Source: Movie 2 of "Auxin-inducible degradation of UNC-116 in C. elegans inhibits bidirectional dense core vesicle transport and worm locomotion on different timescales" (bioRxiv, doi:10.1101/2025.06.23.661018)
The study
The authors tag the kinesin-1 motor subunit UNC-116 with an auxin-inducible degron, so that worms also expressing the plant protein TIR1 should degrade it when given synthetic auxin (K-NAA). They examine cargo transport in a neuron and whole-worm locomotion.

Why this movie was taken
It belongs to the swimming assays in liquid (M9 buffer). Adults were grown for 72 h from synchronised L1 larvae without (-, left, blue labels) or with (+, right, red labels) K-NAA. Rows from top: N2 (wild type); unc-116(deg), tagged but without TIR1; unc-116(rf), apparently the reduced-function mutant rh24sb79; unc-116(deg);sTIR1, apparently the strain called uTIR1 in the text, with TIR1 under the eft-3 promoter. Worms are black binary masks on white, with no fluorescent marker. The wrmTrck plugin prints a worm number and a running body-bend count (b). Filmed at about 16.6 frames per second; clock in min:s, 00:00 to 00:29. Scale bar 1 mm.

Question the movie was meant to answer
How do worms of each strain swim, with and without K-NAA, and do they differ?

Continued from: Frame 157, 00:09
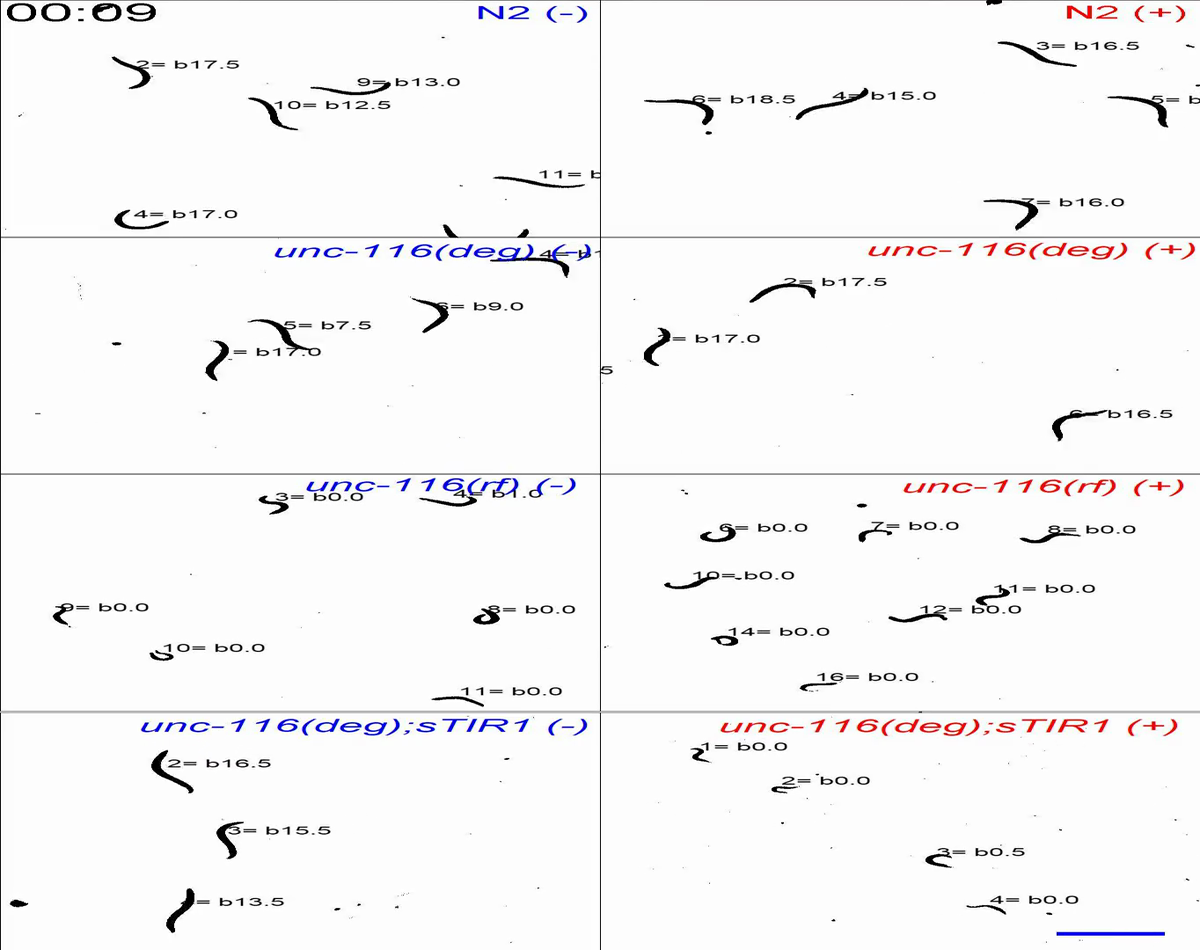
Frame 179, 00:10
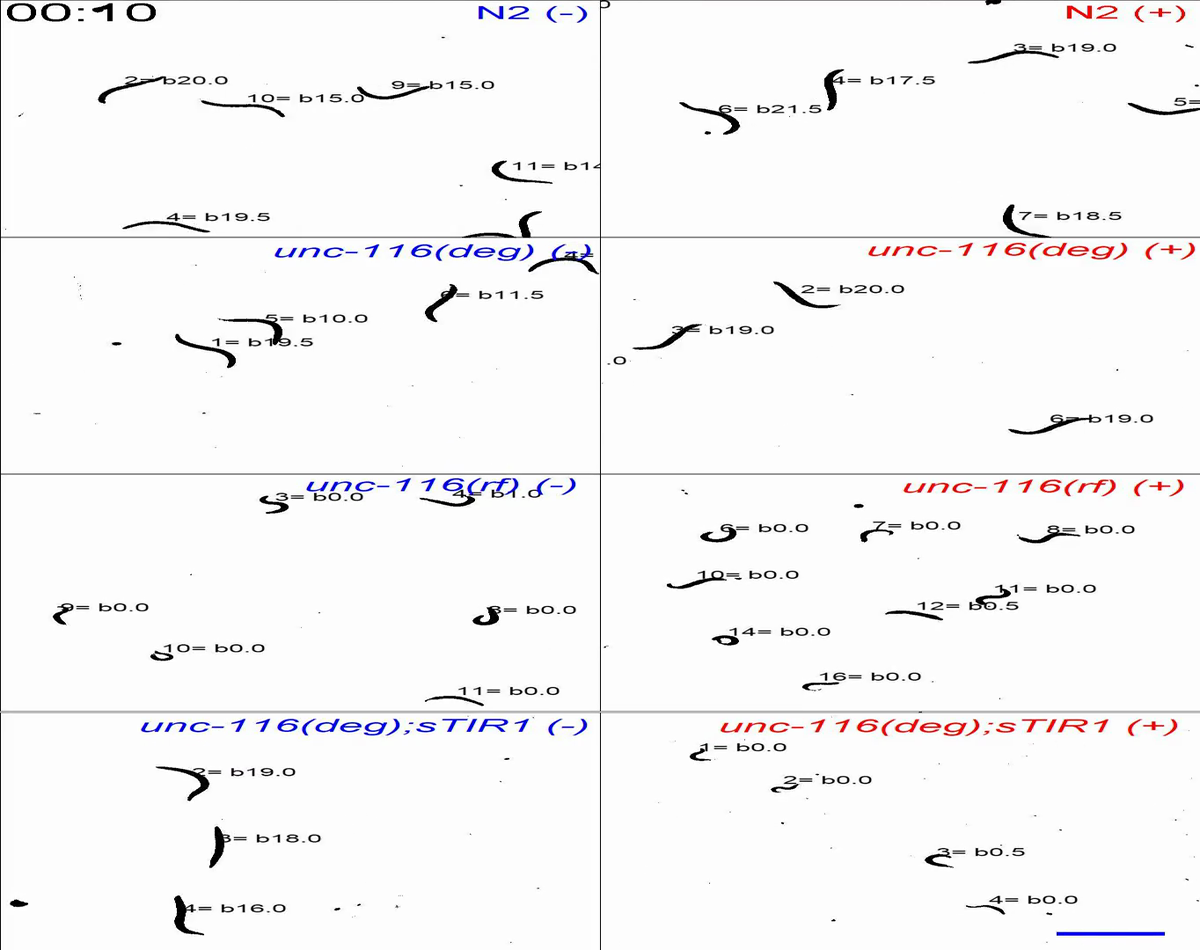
The motor circuit can still complete a slow stroke in at least one kinesin-1 mutant. A treated unc-116(rf) worm gradually flattens and passes from a shallow, slightly S-shaped bend into a gentle arch over more than a second, gaining its first 0.5 count. A treated neighbour partly straightens its curve, and the untreated worm that had been a closed ring opens into a J. Some drive thus reaches muscle on both sides, but too slowly or weakly to make a rhythm, whether the fault lies in nerve, muscle or both.

Among K-NAA-treated TIR1 worms, which gain nothing, one completes a slow reversal: tightly arched at about five seconds, it has passed through an S into a hook on the opposite side. Another leaves its hook and re-enters an S, starting back towards the side it bent to first.

Where kinesin-1 should be working, beating continues: tracked wild-type and tag-only worms gain 2-3 counts in about 1.3 s in either condition. All three untreated TIR1 worms gain 2.5, within the control range, although their totals of 16-19 remain low beside 17.5-21.5 for long-tracked controls, so a small cost of auxin-independent degradation is not excluded.

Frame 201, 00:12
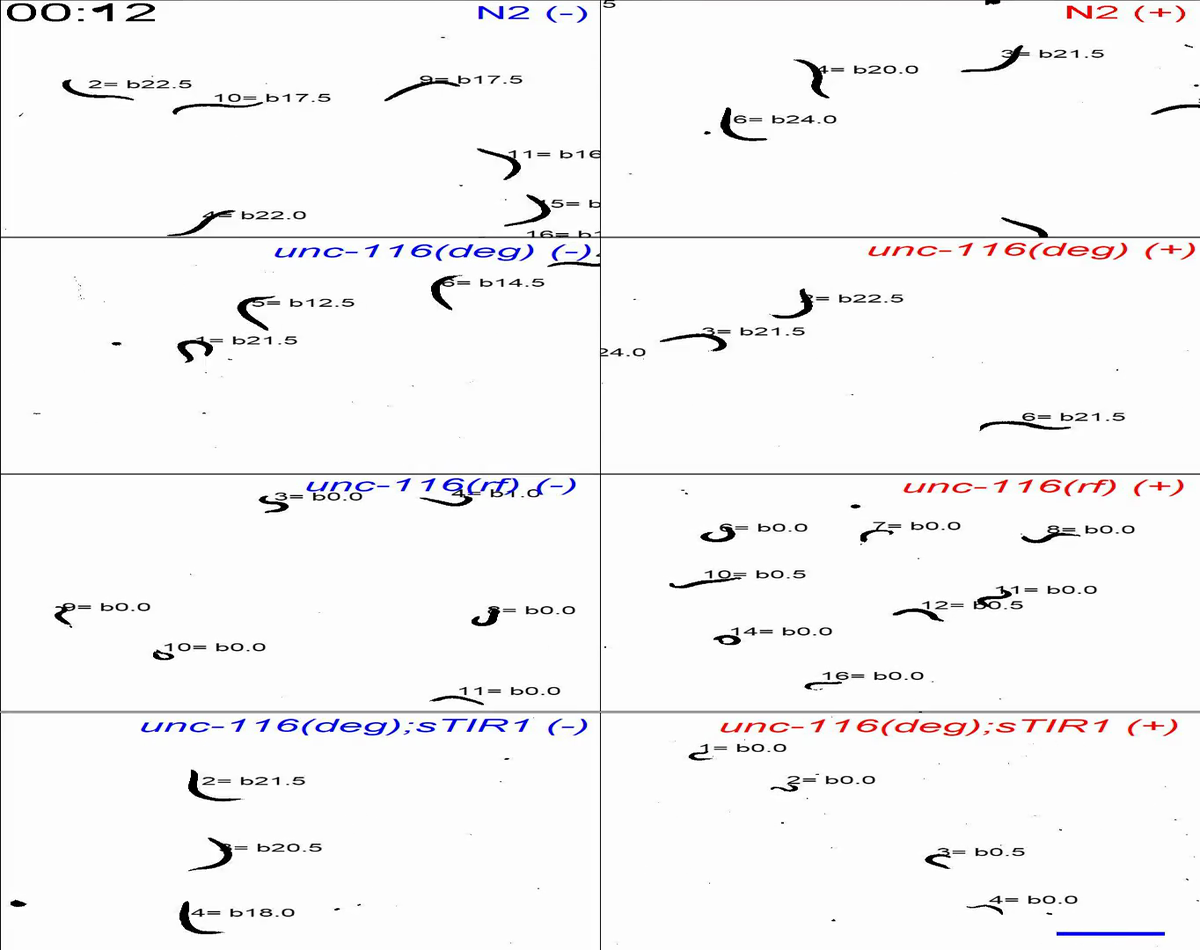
The motor circuit can briefly trade rhythm for one very deep bend, even where kinesin-1 should be working. An untreated tag-only worm alternates normally, then curls until its ends nearly meet and begins to reopen, holding its count at 21.5 for about 0.4 s. This resembles an omega turn, in which crawling worms reorient using strong one-sided contraction, although silhouettes cannot show whether the bend is ventral. Curling alone is therefore not a sign of kinesin-1 loss. The mutants differ in how long they hold their curls and in lacking rapid strokes.

The other tracked controls gain 2.5-3 counts in about 1.3 s in either condition, and untreated TIR1 worms gain 2-2.5, again nearly the same.

The treated unc-116(rf) worm that slowly reversed now deepens its new arch without a return stroke, and a treated neighbour gains 0.5 with only slight flattening, weak evidence of a stroke. The untreated mutant that was ringed for most of the first eight seconds finishes opening into a J, a release lasting seconds where the tag-only worm's curl takes a fraction of one. One K-NAA-treated TIR1 worm slides from its S towards a bend on the side it first used, while the other treated worms hold their curves.

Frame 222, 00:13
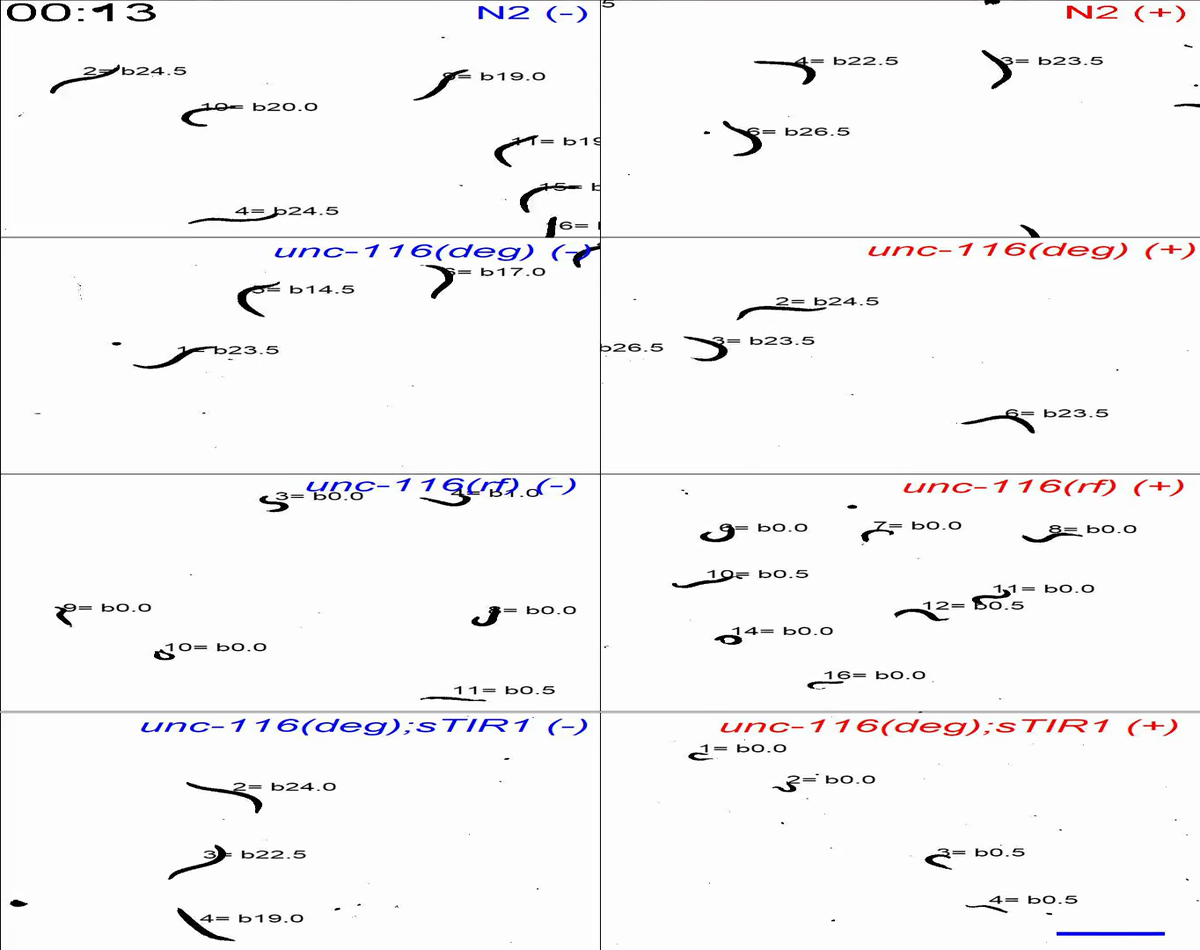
The motor circuit recovers its rhythm almost at once after a deep bend. The curled tag-only worm opens within about 0.2 s and resumes alternating, adding 2 counts in roughly 1.2 s, so its curl was a brief manoeuvre. Other clearly readable controls gain 1.5-2.5 counts in either condition.

Two untreated TIR1 worms keep pace, gaining 2-2.5, but the third gains only 1 as its C-bends give way to shallow curves and nearly straight postures. This could be a spontaneous lull; mild auxin-independent degradation remains possible, but one animal over one second cannot separate them.

Muscle tone still drifts where kinesin-1 is impaired. The shallowest K-NAA-treated TIR1 worm and an untreated unc-116(rf) worm each flatten an arch and gain 0.5, but neither forms a clear opposite bend, so these counts mark relaxation or weak drive more than a stroke. Another treated TIR1 worm gains no count, yet its bend is now back on the side where it ringed at three seconds, after a hook to the other side at eight to nine. It has thus made about one full alternation in some ten seconds, so a very slow side-to-side sequence survives in this animal. Most mutants barely change.

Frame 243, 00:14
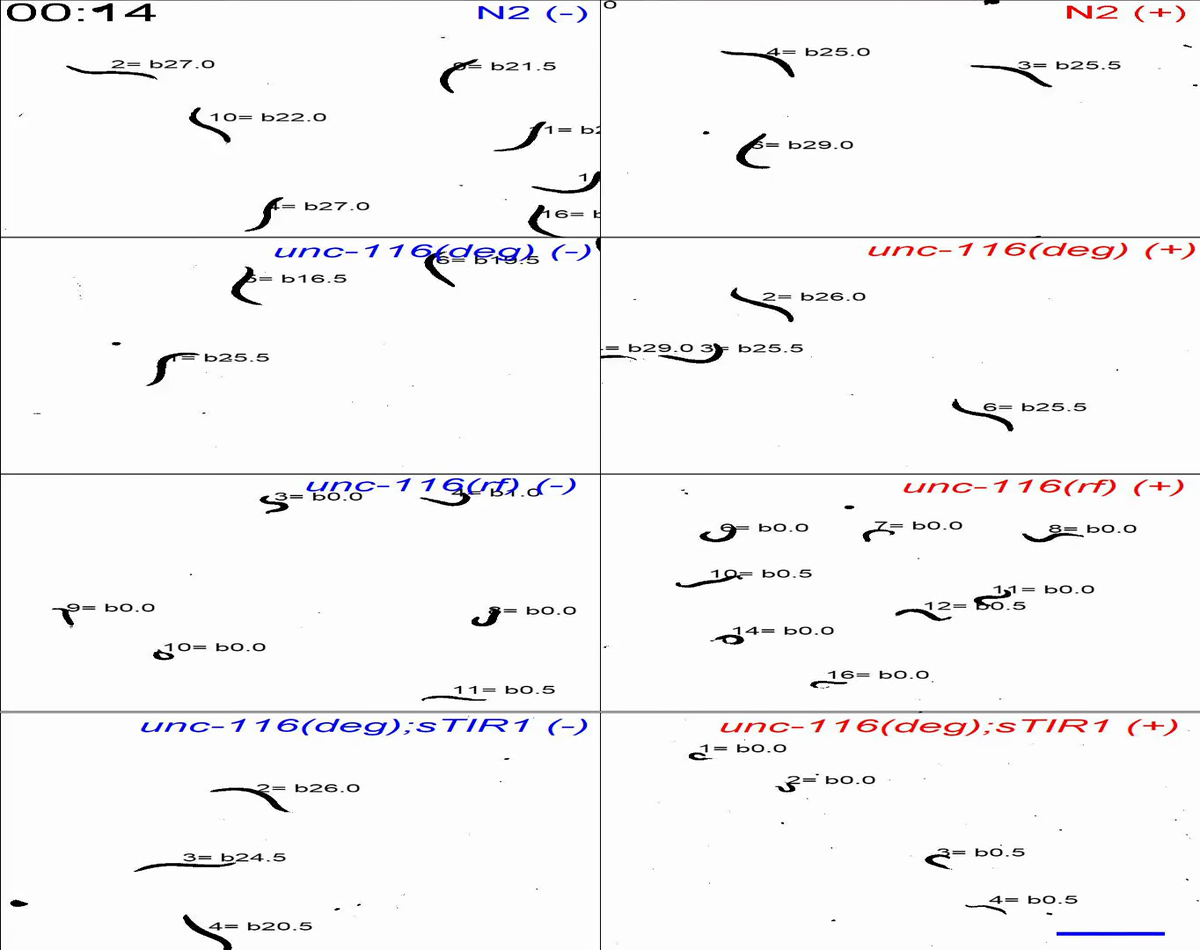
The motor circuit of the lagging untreated TIR1 worm recovers its alternation. It starts nearly straight, then within about half a second makes deep bends to opposite sides and gains 1.5 counts in roughly 1.2 s. Its two neighbours gain 2 each. This rapid recovery favours a temporary lull, perhaps a brief change in the drive to its motor neurons, over a lasting defect from auxin-independent degradation, though mild loss of kinesin-1 remains possible.

Other readable controls keep their rhythm: wild-type worms gain 2-2.5 counts and tag-only worms 1.5-2.5, with K-NAA making no clear difference.

Where kinesin-1 is impaired, no worm gains a count. Two K-NAA-treated TIR1 worms draw into slightly tighter curls, and one untreated unc-116(rf) worm slightly reshapes its hook, while most others hold their curves. Their muscle can evidently still shorten on one side, but no opposing stroke follows. That fits weak or poorly alternating nerve drive, without excluding a muscle defect.

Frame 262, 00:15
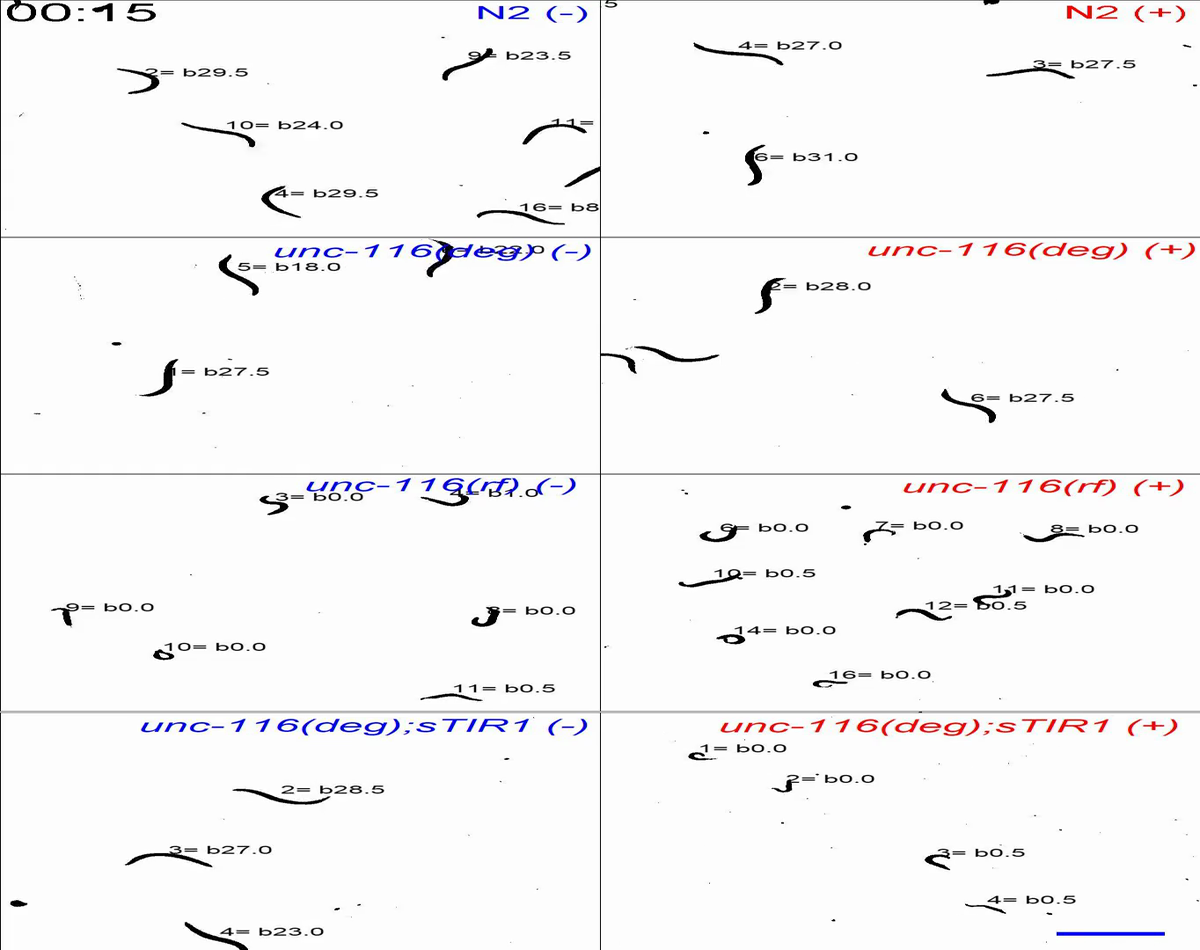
The motor circuit of the previously slow untreated TIR1 worm is back at full pace. It gains 2.5 counts in roughly 1.2 s, as do its two neighbours, while readable controls gain 1.5-2.5. This supports a temporary lull over a lasting loss of kinesin-1, although the worm lies partly outside the field, so its counts are less certain.

The lowest control gain comes from an untreated tag-only worm that folds into a deep hairpin for about 0.2-0.3 s, then reopens. A second tag-only animal has now done this, so brief deep bends are probably part of normal swimming. Two treated tag-only worms touch and lose their counts, but their bodies still change curvature.

Where kinesin-1 is impaired, counts stay flat. One treated TIR1 worm reshapes its hook into a kink and the flattest untreated unc-116(rf) worm slowly deepens its arch, so some muscle still shortens locally, but neither makes an opposing stroke. Most others hold their curves.

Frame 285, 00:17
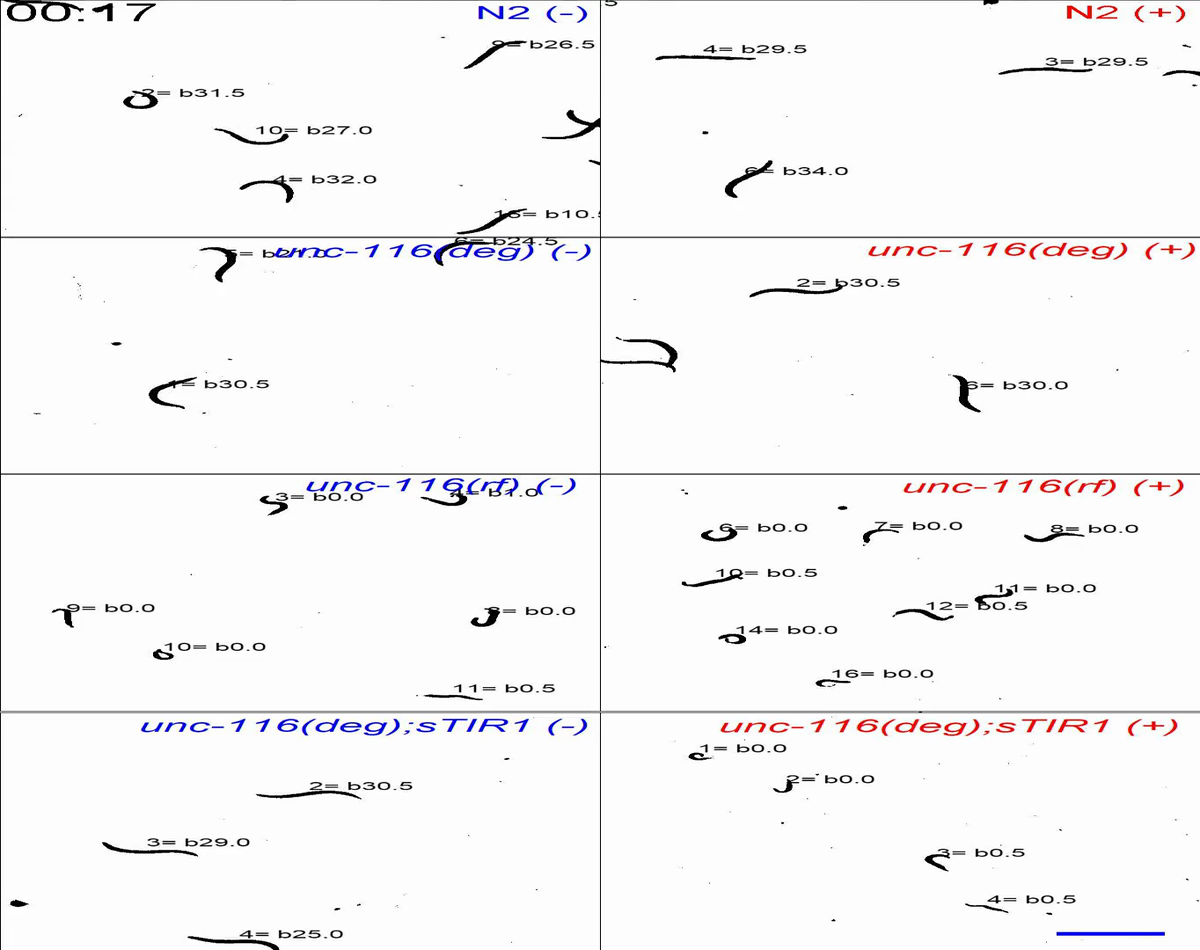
The motor circuit sometimes drives an unusually deep bend in wild type too. One untreated wild-type worm passes from an ordinary C-bend into a nearly closed ring within about 0.25 s, after gaining 2 counts. This supports the idea that brief curling belongs to normal swimming and is not caused by the tag, although reopening is not yet visible. Other readable controls gain 2-3 counts in about 1.3 s, with or without K-NAA.

The three untreated TIR1 worms each gain 2. They now total 25-30.5, against 29.5-34 for most long-tracked controls, so a slight deficit from auxin-independent degradation remains possible, though the lowest total includes the earlier lull and only three animals are followed.

Where kinesin-1 is impaired, no count rises. The flattest untreated unc-116(rf) worm loses the arch it had just deepened, and the slowly alternating treated TIR1 worm holds its J-shaped bend on one side with only small changes. Their muscle still tightens and relaxes, but neither crosses to the opposite bend in this interval.

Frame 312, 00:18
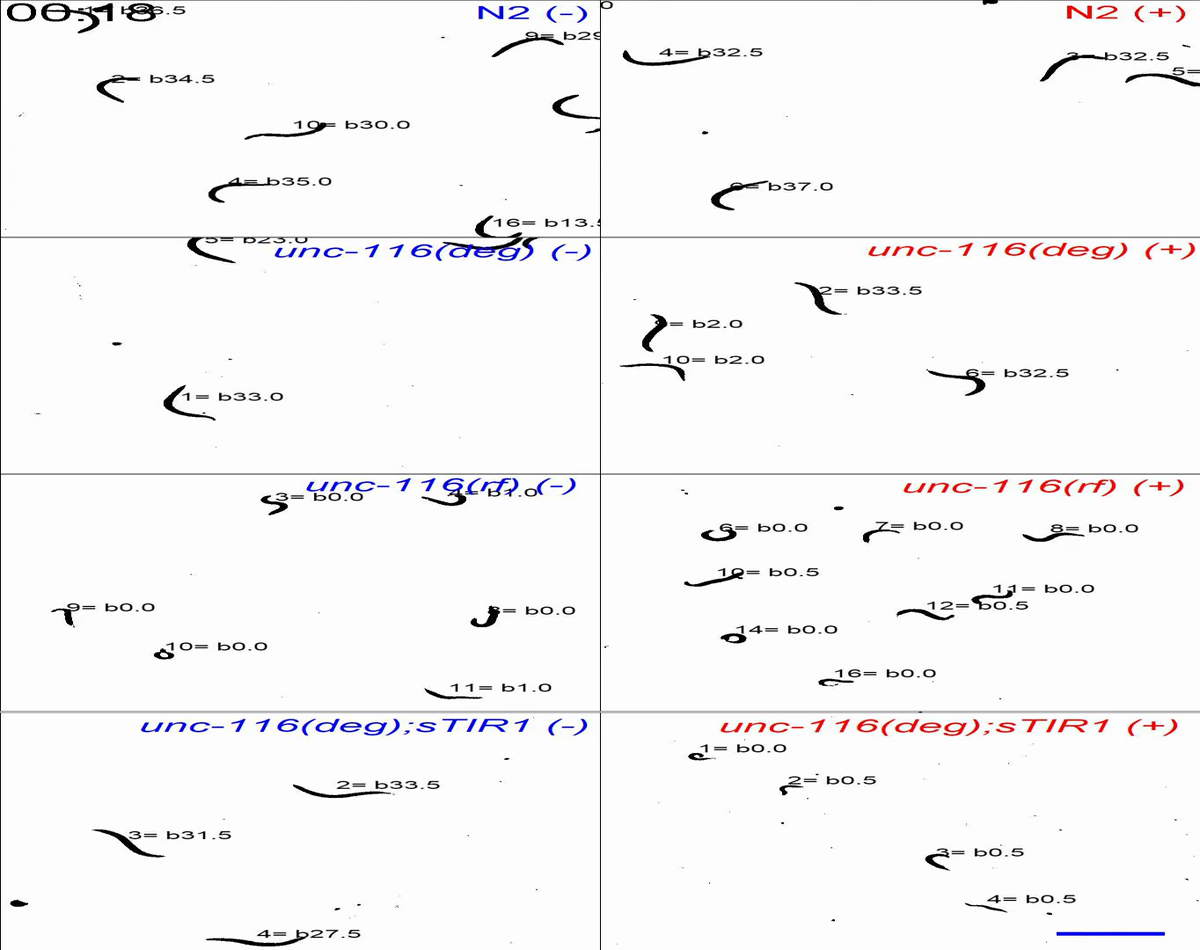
The motor circuit of the curled wild-type worm returns to alternation almost immediately. Its ring opens within about 0.3 s, and the worm then bends to both sides and gains 3 counts in roughly 1.5 s. Tight curling is therefore a reversible manoeuvre here, consistent with the recoveries of the tag-only worms. Other readable controls gain 2-3 counts. Two treated tag-only worms separate after contact, and each reaches 2.0 on a fresh count, so their restarted totals again reflect tracking.

Untreated TIR1 worms gain 2.5-3, within the control range, so any effect of auxin-independent degradation remains small.

The slowly alternating K-NAA-treated TIR1 worm unbends from its J, passes through nearly straight and hooks to the opposite side, all in about a second and a half, gaining its first 0.5. This is a real reversal, the third visible in this animal, so its circuit still alternates, but with pauses of several seconds on each side. The flattest untreated unc-116(rf) worm gains 0.5 while nearly straight, having now lost its original arch and begun a slight opposite dip; another loosens its hook. Muscle on both sides can contract and relax, so weak or poorly timed drive remains plausible, without excluding muscle impairment.

